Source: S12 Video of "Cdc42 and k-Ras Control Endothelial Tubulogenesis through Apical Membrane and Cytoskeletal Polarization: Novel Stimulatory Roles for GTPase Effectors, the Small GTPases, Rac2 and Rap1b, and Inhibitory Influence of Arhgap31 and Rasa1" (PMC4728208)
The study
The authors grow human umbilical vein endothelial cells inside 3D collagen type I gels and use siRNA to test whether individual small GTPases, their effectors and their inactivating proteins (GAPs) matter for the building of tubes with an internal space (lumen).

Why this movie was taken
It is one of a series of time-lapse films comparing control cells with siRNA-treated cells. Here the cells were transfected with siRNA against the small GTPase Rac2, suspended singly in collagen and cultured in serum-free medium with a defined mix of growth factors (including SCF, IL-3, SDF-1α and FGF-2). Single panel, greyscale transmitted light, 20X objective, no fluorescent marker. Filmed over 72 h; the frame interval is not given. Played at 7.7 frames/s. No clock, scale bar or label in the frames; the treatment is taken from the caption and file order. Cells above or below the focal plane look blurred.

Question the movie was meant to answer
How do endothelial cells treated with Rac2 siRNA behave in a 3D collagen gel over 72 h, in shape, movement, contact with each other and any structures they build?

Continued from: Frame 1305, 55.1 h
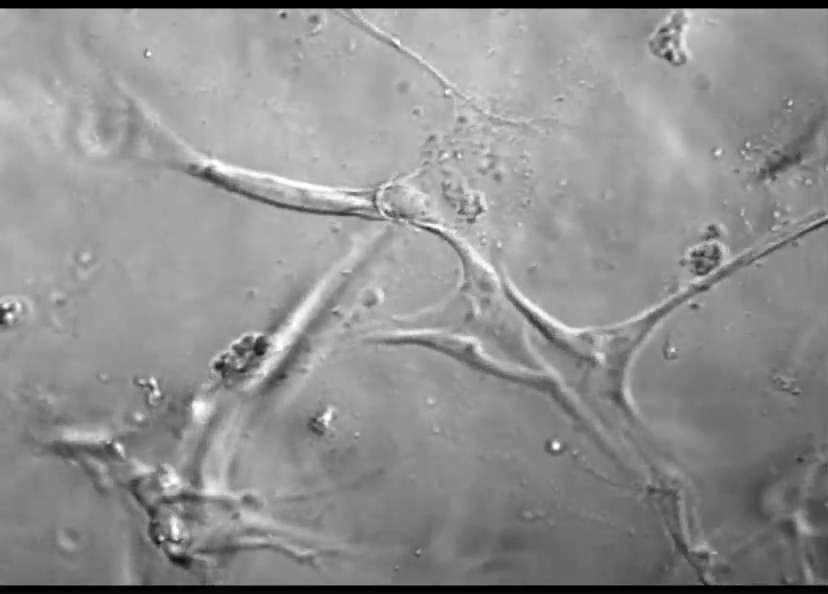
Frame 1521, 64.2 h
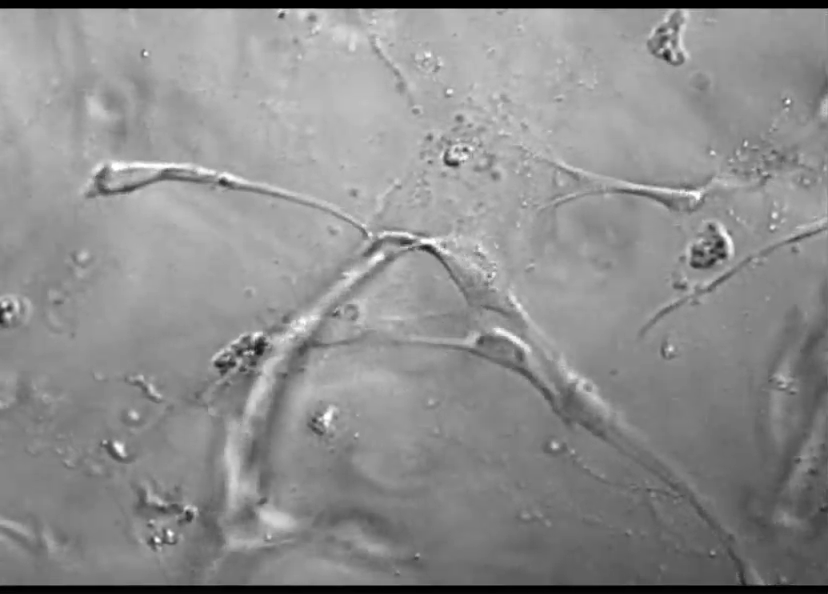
The cells are trading one broad junction for long cords, and one appears to switch between groups. From 56.6 h the lower-left cluster unfolds a process that curves up the left edge and reaches the clump's arm at about 59.7 h. By 61.2 h its lower end has let go, and by 64.2 h the cell has shortened into a blunt end on that arm, suggesting front adhesion, then rear release and contraction.

The diagonal path from clump to lower left is used twice. A thick, slightly out-of-focus cell body slides down it from 57.7 h and leaves the upper part as empty parallel lines by 59.7 h. From 60.2 h a new process advances from the clump down the same lines, and by 64.2 h a thick strand fills them again. Such reuse fits a matrix tunnel or aligned collagen guiding cells.

The central web narrows, and the right-edge sprout thins and detaches by about 63 h. Above it, a spiky cell emerges near the debris and extends two processes.

The clump's oval is gone by 58.1 h, so it was not an established lumen. A larger clear, rim-bounded space opens in the clump at about 60.1 h but is narrowing by 60.7 h and collapsed to a thin cord by 61.2 h. This could be a lumen that fails to hold, or a gap between moving cells. A new rimmed compartment in the central cord may be a vacuole or just a gap. Rac2-siRNA cells remain invasive late, without a proven continuous lumen.

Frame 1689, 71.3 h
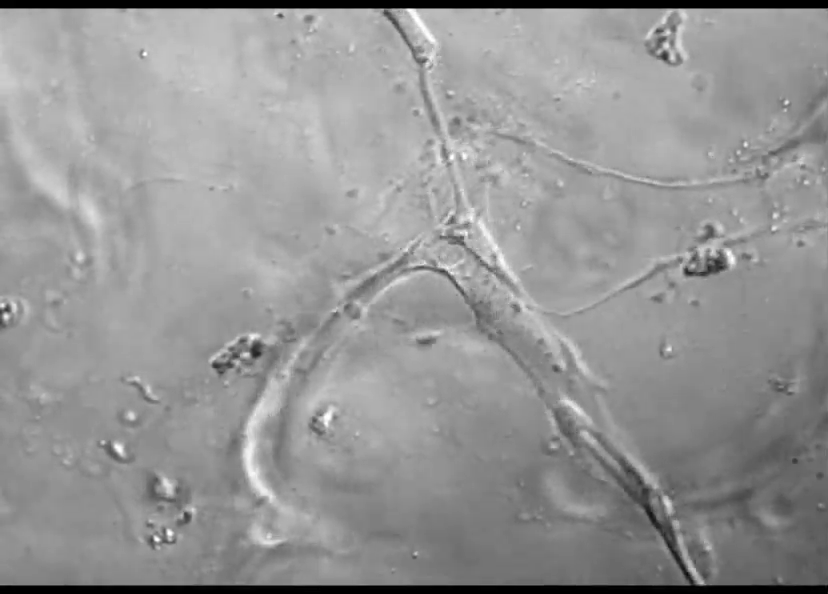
The cells finish by pulling one arm into the network and recruiting new partners to its apex. The blunt-ended arm at upper left shortens steadily from 66.6 h and merges into the apex by about 70.4 h, leaving a faint line in the matrix, probably by rear release and actomyosin contraction. The spiky cell crawls toward the top along its leading process, trailing a long thread. By 68.8 h the apex spreads upward, and by 71.3 h a strand joins it to a cell body at the top, possibly this same migrant. The right-edge sprout regains the cord at about 69.8 h.

The cross-strand snaps off the left arm at about 69.7 h and springs back toward the cord. It bridges the gap again from about 70.4 h, then fades after 71.1 h, leaving a small remnant. The cord's rimmed compartment was gone by 65.4 h, so it was no stable lumen. The cord is now broad and smooth-edged, with a long clear-looking stretch lower down, which could be a lumen or flattened, overlapping cells.

Rac2-siRNA cells thus still invade, contract and form cords at 71 h, although no division is evident in this interval. Whether their tube formation is normal cannot be settled without lumen staining.

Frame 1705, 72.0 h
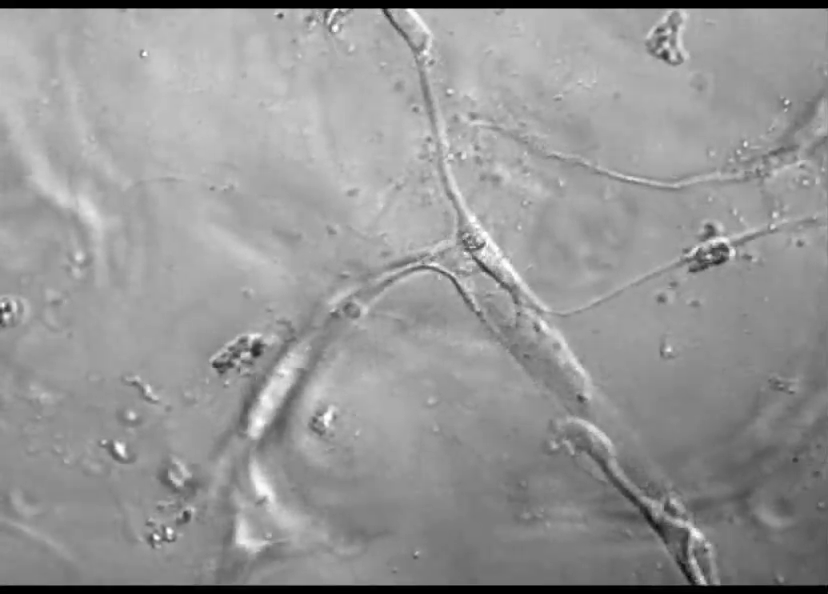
The cells are still contracting and sliding within the network as filming ends, so the cords have not settled into a stable tube. At the apex, the upward-spreading web withdraws by about 71.8 h into a compact cell body with a granular, rounded interior, leaving a smooth strand to the top cell. This probably reflects loss of protrusion plus actomyosin tension. The right-edge sprout also straightens but keeps its contact with the cord.

The lower-right cord draws apart: its broad upper part tapers while the lower part gathers into a blunt, rounded end. The clear stretch I noted at 71.3 h was therefore more likely overlapping cells than a continuous lumen, although a faint connection may remain out of focus.

In the left arm, a thick segment forms above a narrowing neck, probably as a cell body shifts along it; its bright interior is not proof of a lumen. The small ring beside this arm is not a vacuole either: it already lay free in the matrix before the arm was there, so it is probably a cell fragment the cells have pushed against.

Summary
Endothelial cells build vessels in collagen by gripping the matrix, cutting paths through it, joining neighbours and opening a lumen; in other work Cdc42, Rac1 and Rac2 are among the GTPases that control this [PMC7307772]. Here, Rac2-siRNA cells began rounded and spiky, singly or in small clusters (0 h). By 7.6 h many had polarised into spindles with one or two long processes. Three cells divided between about 7 and 13 h, while others appeared to die as blebbing, beaded masses. Migration broke up the central cluster by 14.9 h, and multicellular cords had formed by 24 h. From about 32 h, sprouts met cords and linked them into a branched network. Connections kept forming, carrying tension, snapping and re-forming: one junction was lost at about 38 h, another gained at 41.5 h, and a bridge was rebuilt at 49.8 and 52.8 h. At 72 h a few thick cords still met at one branch point, but cells were still sliding and contracting. Protrusion, invasion and contact therefore persisted, whereas each clear compartment that could be followed was lost, some within about an hour. No stable lumen was proven.

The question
The movie answers partly. Shape, movement and contact are clear: cells change from spiky spheres (0 h) to elongated cords (24 h), then to a branched network (41.7 h) that is rewired repeatedly (50.5 h) and remains connected but unsettled at 72 h. Rac2-siRNA cells can therefore invade, divide, join and branch.

The study's two control films help. Control cells also migrate, break links and rebuild them, so rewiring alone is not a Rac2 effect. But one control keeps a broad, multi-armed hub with smooth, clear-looking walls from about 40 h to the end, and the other holds a wide branch with a clear interior from about 62 to 72 h. No structure here stays that wide for that long. The difference fits a need for Rac2 in keeping lumens open rather than in invasion or contact. It remains a suggestion: there is one field for Rac2, the fields differ in cell number, knockdown is not shown, and transmitted light cannot separate lumens from flattened or overlapping cells. Residual Rac2, or Rac1, could support the behaviour that remains.

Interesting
First, cells reused an abandoned route: faint parallel lines left by the clump's old link (40.1 h) were followed by a new process at 44.2–45.5 h. A cell body slid down the path at 57.7–59.7 h, and a fresh strand filled it again by 64.2 h. This could be an MT1-MMP-cut tunnel or aligned collagen. I am confident of the reuse, less of the cause. Test with fluorescent collagen, cleaved-collagen staining and MT1-MMP inhibition.

Second, clear compartments opened and collapsed: a ring at the right edge lasted from 23.6 to 24.6 h, and a larger space in the clump from 60.1 to 61.2 h. These could be vacuoles or lumens that fail to stabilise, or gaps between moving cells. That they vanish is sure; that they were lumens is not. Test with fluid-phase dextran, an apical marker and confocal time-lapse, with Rac2 restored in rescue cells.

Third, junctions broke and re-formed throughout, often with recoil; a sprout tip snapped back within about 8 minutes at 52.5 h. Contractile pull may exceed adhesion strength. Outlines changed about as fast in one control and somewhat more slowly in the other: about 31% of the outline was still shared after 6 h here, against 31% and 40%. I am confident of the turnover, and doubt that Rac2 loss alone causes it. Test with VE-cadherin imaging, laser cutting and mild myosin inhibition in both conditions.

